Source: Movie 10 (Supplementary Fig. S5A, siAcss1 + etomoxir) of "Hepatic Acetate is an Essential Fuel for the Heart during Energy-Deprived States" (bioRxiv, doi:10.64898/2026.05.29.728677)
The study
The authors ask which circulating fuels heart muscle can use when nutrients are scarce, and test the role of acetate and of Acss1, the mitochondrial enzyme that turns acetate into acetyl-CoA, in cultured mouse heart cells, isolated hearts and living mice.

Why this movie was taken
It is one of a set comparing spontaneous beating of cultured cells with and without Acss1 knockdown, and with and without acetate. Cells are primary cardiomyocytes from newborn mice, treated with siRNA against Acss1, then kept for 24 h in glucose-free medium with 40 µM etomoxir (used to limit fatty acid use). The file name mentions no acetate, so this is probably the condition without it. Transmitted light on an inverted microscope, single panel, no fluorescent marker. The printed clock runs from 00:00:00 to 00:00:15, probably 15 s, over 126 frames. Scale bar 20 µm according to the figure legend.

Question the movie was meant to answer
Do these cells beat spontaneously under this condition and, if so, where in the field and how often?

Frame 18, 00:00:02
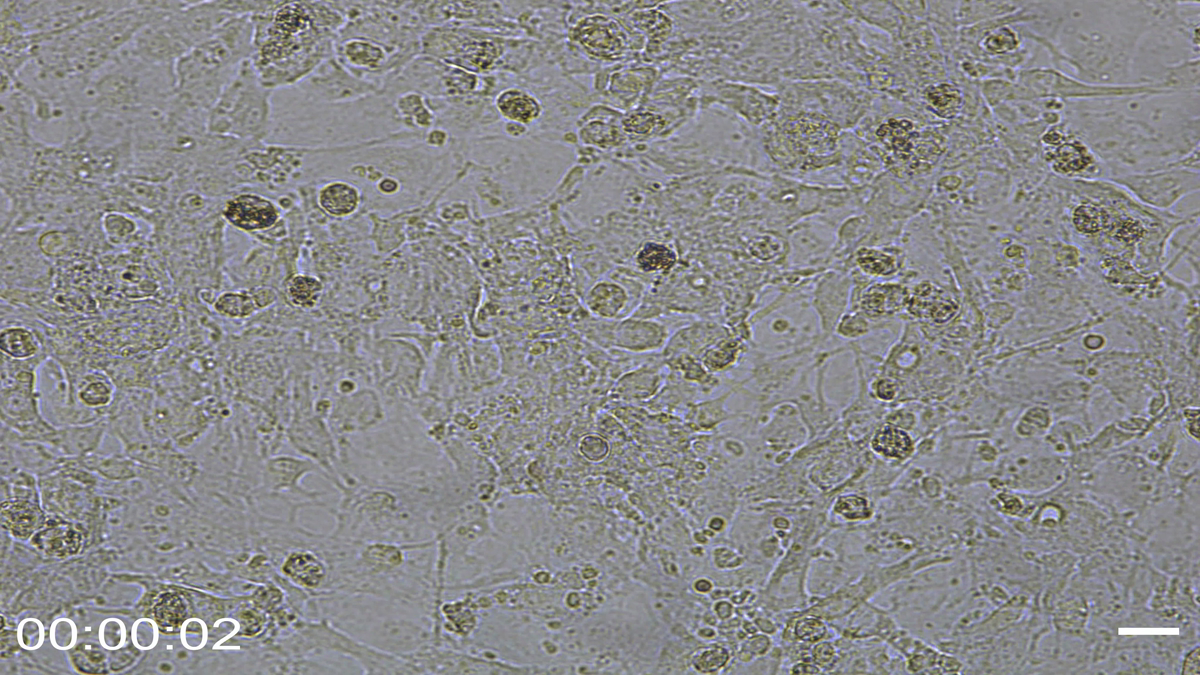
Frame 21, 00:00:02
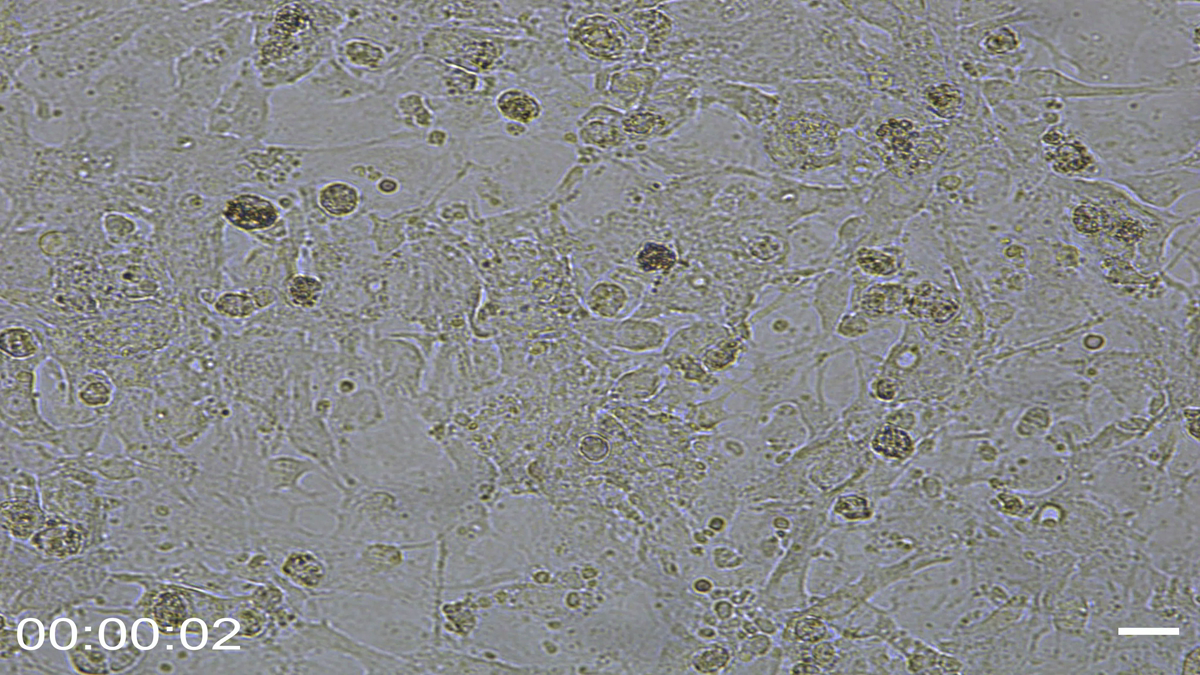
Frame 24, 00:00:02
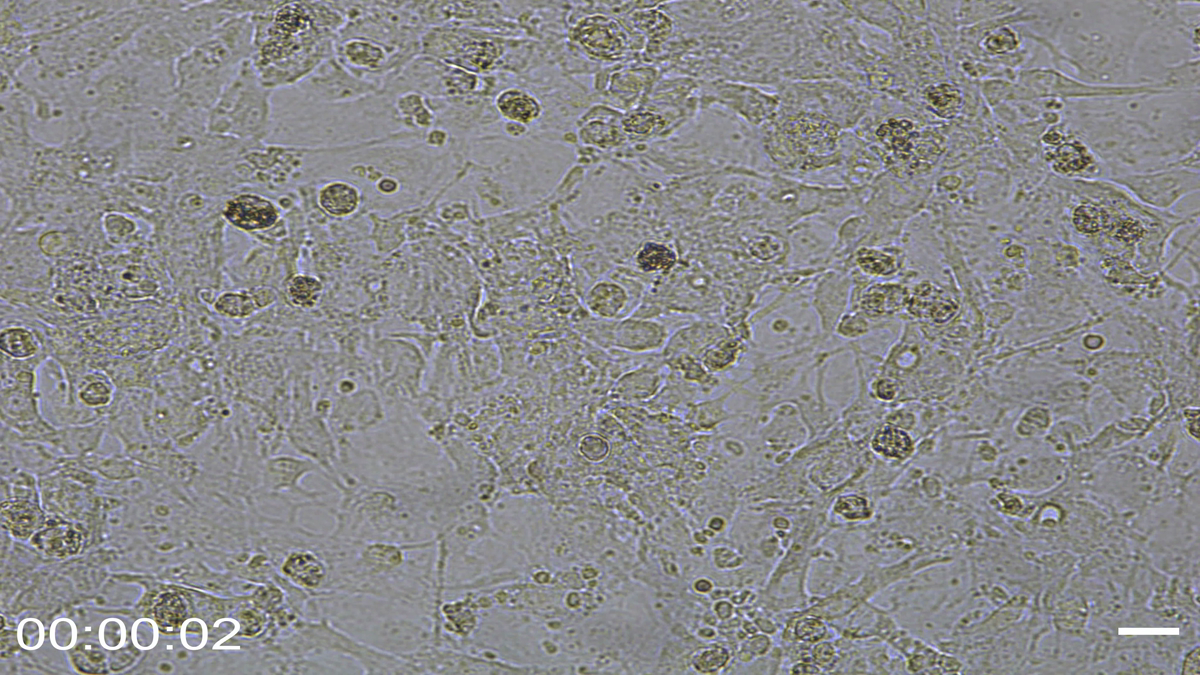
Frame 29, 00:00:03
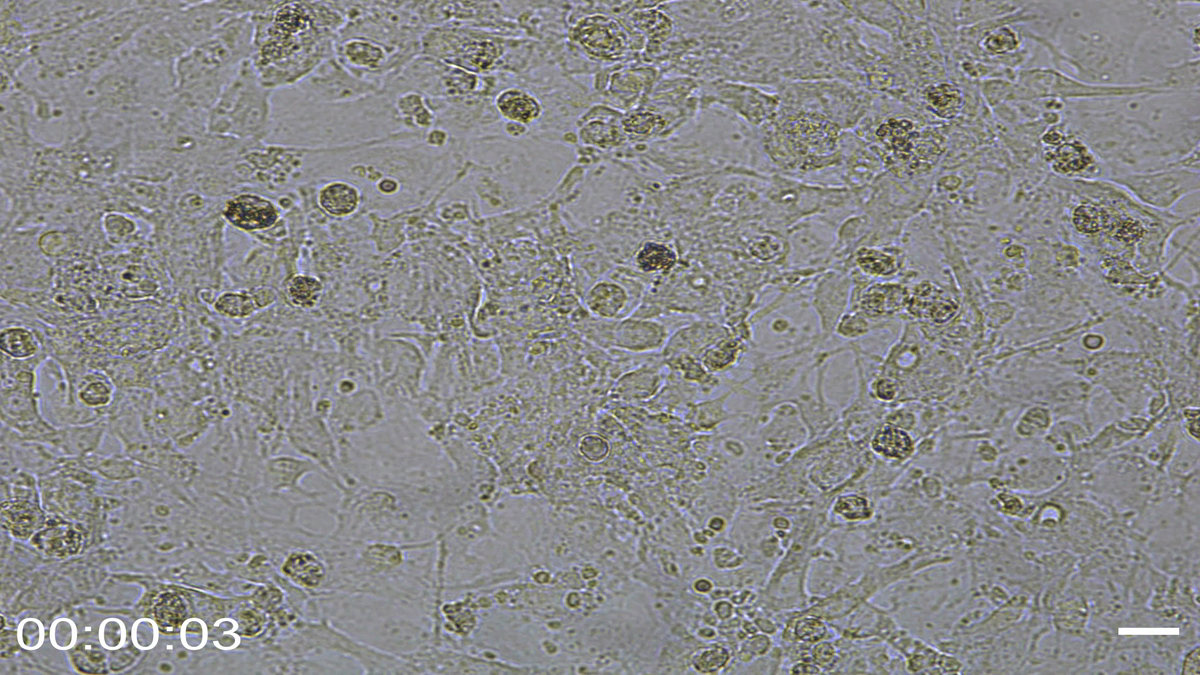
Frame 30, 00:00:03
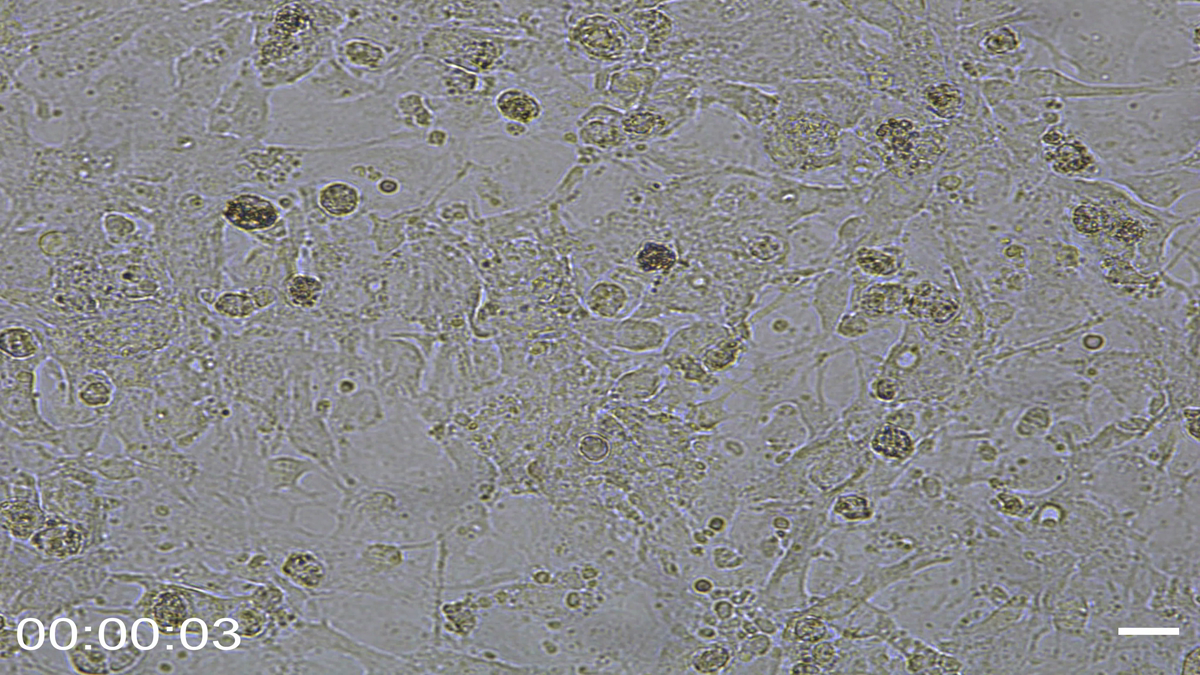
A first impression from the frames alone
A contraction zone travels along one cell at calcium-wave speed in a layer that otherwise does not beat. The notes measure an inward-drawn zone that moves roughly 20-30 µm in about 0.4 s (about 50-80 µm/s) while the part behind it relaxes. Gap-junction spread or an action potential should be much faster, and slow non-muscle contraction much slower. A calcium wave is the best reading, which is inference because calcium is not reported. It implies a loaded store and enough ATP for relaxation in a cell with glucose removed and fatty acid entry limited. The question raised is whether starvation converts beating cells into wave-generating cells, or whether waves always occur and are only unmasked when the beat stops.

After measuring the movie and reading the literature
Slow travelling contraction in a starved heart-cell culture
In a starved heart-cell layer that has almost stopped beating, one of four small local movements was a contraction that passed from left to right over about a third of a second, slow enough to suit a calcium wave, although calcium was not recorded and two neighbouring cells contracting in turn would look similar.

What could not be tested comes first. No calcium was recorded, the glucose controls beat too often to leave pauses in which waves could be seen, and the one available test of smooth against stepwise travel leaned slightly toward steps.

Heart cells normally shorten all at once, because the electrical signal crosses a cell in about a millisecond. When calcium stores release spontaneously, a calcium wave creeps along the cell and shortening creeps with it. The first reader claimed to see this in one starved, Acss1-depleted cell.

The movement is real. At the left edge of the field, frames 22-25, the granular cytoplasm is drawn inward by a third of a pixel, about nine times the noise. Material converges from both sides and is stretched beyond both ends, so something inside contracts. The centre of motion moves from x=75 to 138 px, and the left end has relaxed while the right end peaks. The delay is 2 frames over 35 um, about 144 um/s by regression and 57 um/s by centroid.

It is one of four local events in the movie. The largest, at frames 99-101, is simultaneous over 32 um by the same regression, so the layer does still beat and the method does not create travel. Three of nine events in the siAcss1 movie with acetate also travel slowly; two of them share one path, and the third is cut by the image edge. Neither of two clear twitches in the control-siRNA movie travels. Single fields and such counts cannot support an effect of Acss1 or of starvation.

The moving zone advances in a step and overlaps a cell margin, so 'one cell' is not shown. The scale is also uncertain: two legends give 20 and 40 um for bars of the same pixel length.

A calcium wave in one cell is the leading reading (about 50%), with two cells or segments contracting in sequence close behind (about 40%). Contracting calcium waves at about 118 um/s are known in rat heart, and in mouse myocytes mitochondrial depolarisation promotes waves while blocking ATP synthase or glycolysis does not. ATP in this condition is about a quarter of control, a bulk value that says nothing about this cell.

Figures S5, 2, 3 and S4, with the text and supplement, show beat rates and no spread within cells. What is left as new is only the setting. The low rate in Fig S5B may include such local events (inference).

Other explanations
Two adjacent cells or segments activated one after the other with about 0.2 s delay: about 40%. For: step model fits slightly better in 3 of 4 slow events, the zone overlaps a cell margin, and Movie 11 also shows two zones (x about 62, then about 12). Against: a weaker contracting patch bridges the two zones in frame 24, and in the edge-cut Movie 11 event the steady model fits better (0.66 versus 0.82). A calcium wave passing between cells would also fit this.
Synchronous twitch blurred by about 8 frames/s or by uneven relaxation: about 7%. Against: delay of nearly 2 frames; in-movie twitch 0.08 frame.
Passive pull from outside the field: about 1%. Against: convergence from both sides with stretch outside both ends.
Artefact (compression, drift, row banding, rolling shutter): about 2%. Row banding exists and was removed; drift is 0.36 px over the whole movie; the event is local and moves along rows.

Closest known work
Nearest: PMC9842683 (passages read): calcium waves with asynchronous contractions in perfused rat heart myocytes after saponin, 117.8 um/s, confined to single myocytes, abolished by FCCP. Same: moving contraction, similar speed. Differs: adult rat heart, membrane damage, calcium imaged. Left as new: only the setting (cultured newborn mouse cells, glucose-free + etomoxir, siAcss1), without calcium proof.
PMC3857829 (passages read): partial mitochondrial depolarisation increases calcium waves and triggered beats in mouse ventricular myocytes; oligomycin and iodoacetic acid did not mimic it, which speaks against low ATP or blocked glycolysis alone as cause.
PMC5852542 (passages read): acid loading with high acetate changes wave frequency and speed in calcium-overloaded rat myocytes.
PMC4452796 (search abstract only): unstable spontaneous activity in neonatal rat monolayers, tissue scale.
In 8 literature searches I found no report of travelling contraction in glucose-free, etomoxir-treated neonatal mouse cells.

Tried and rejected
Coarse displacement maps before row correction gave horizontal bands: rejected as illumination or readout banding. Movements at (400,184) and (1096,344) are taken as floating particles, and (216,600) is the clock. Frame-1 events in other movies are treated as start-of-file artefacts or drift. Waves between glucose beats could not be sought: no pause is long enough. Frames 95-97 shift about 15 px without one direction (R2 0.17): not counted. Frame 107 (R2 0.51, speed interval 105 to over 10,000 um/s): ambiguous, not counted. In Movie 11, frames 24-29 show a consistent but short delay (0.32 frame, 354 um/s) and frames 100-104 a delay of 0.74 frame (281 um/s): not counted as slow events, but they show that slow and synchronous events are not cleanly separated.

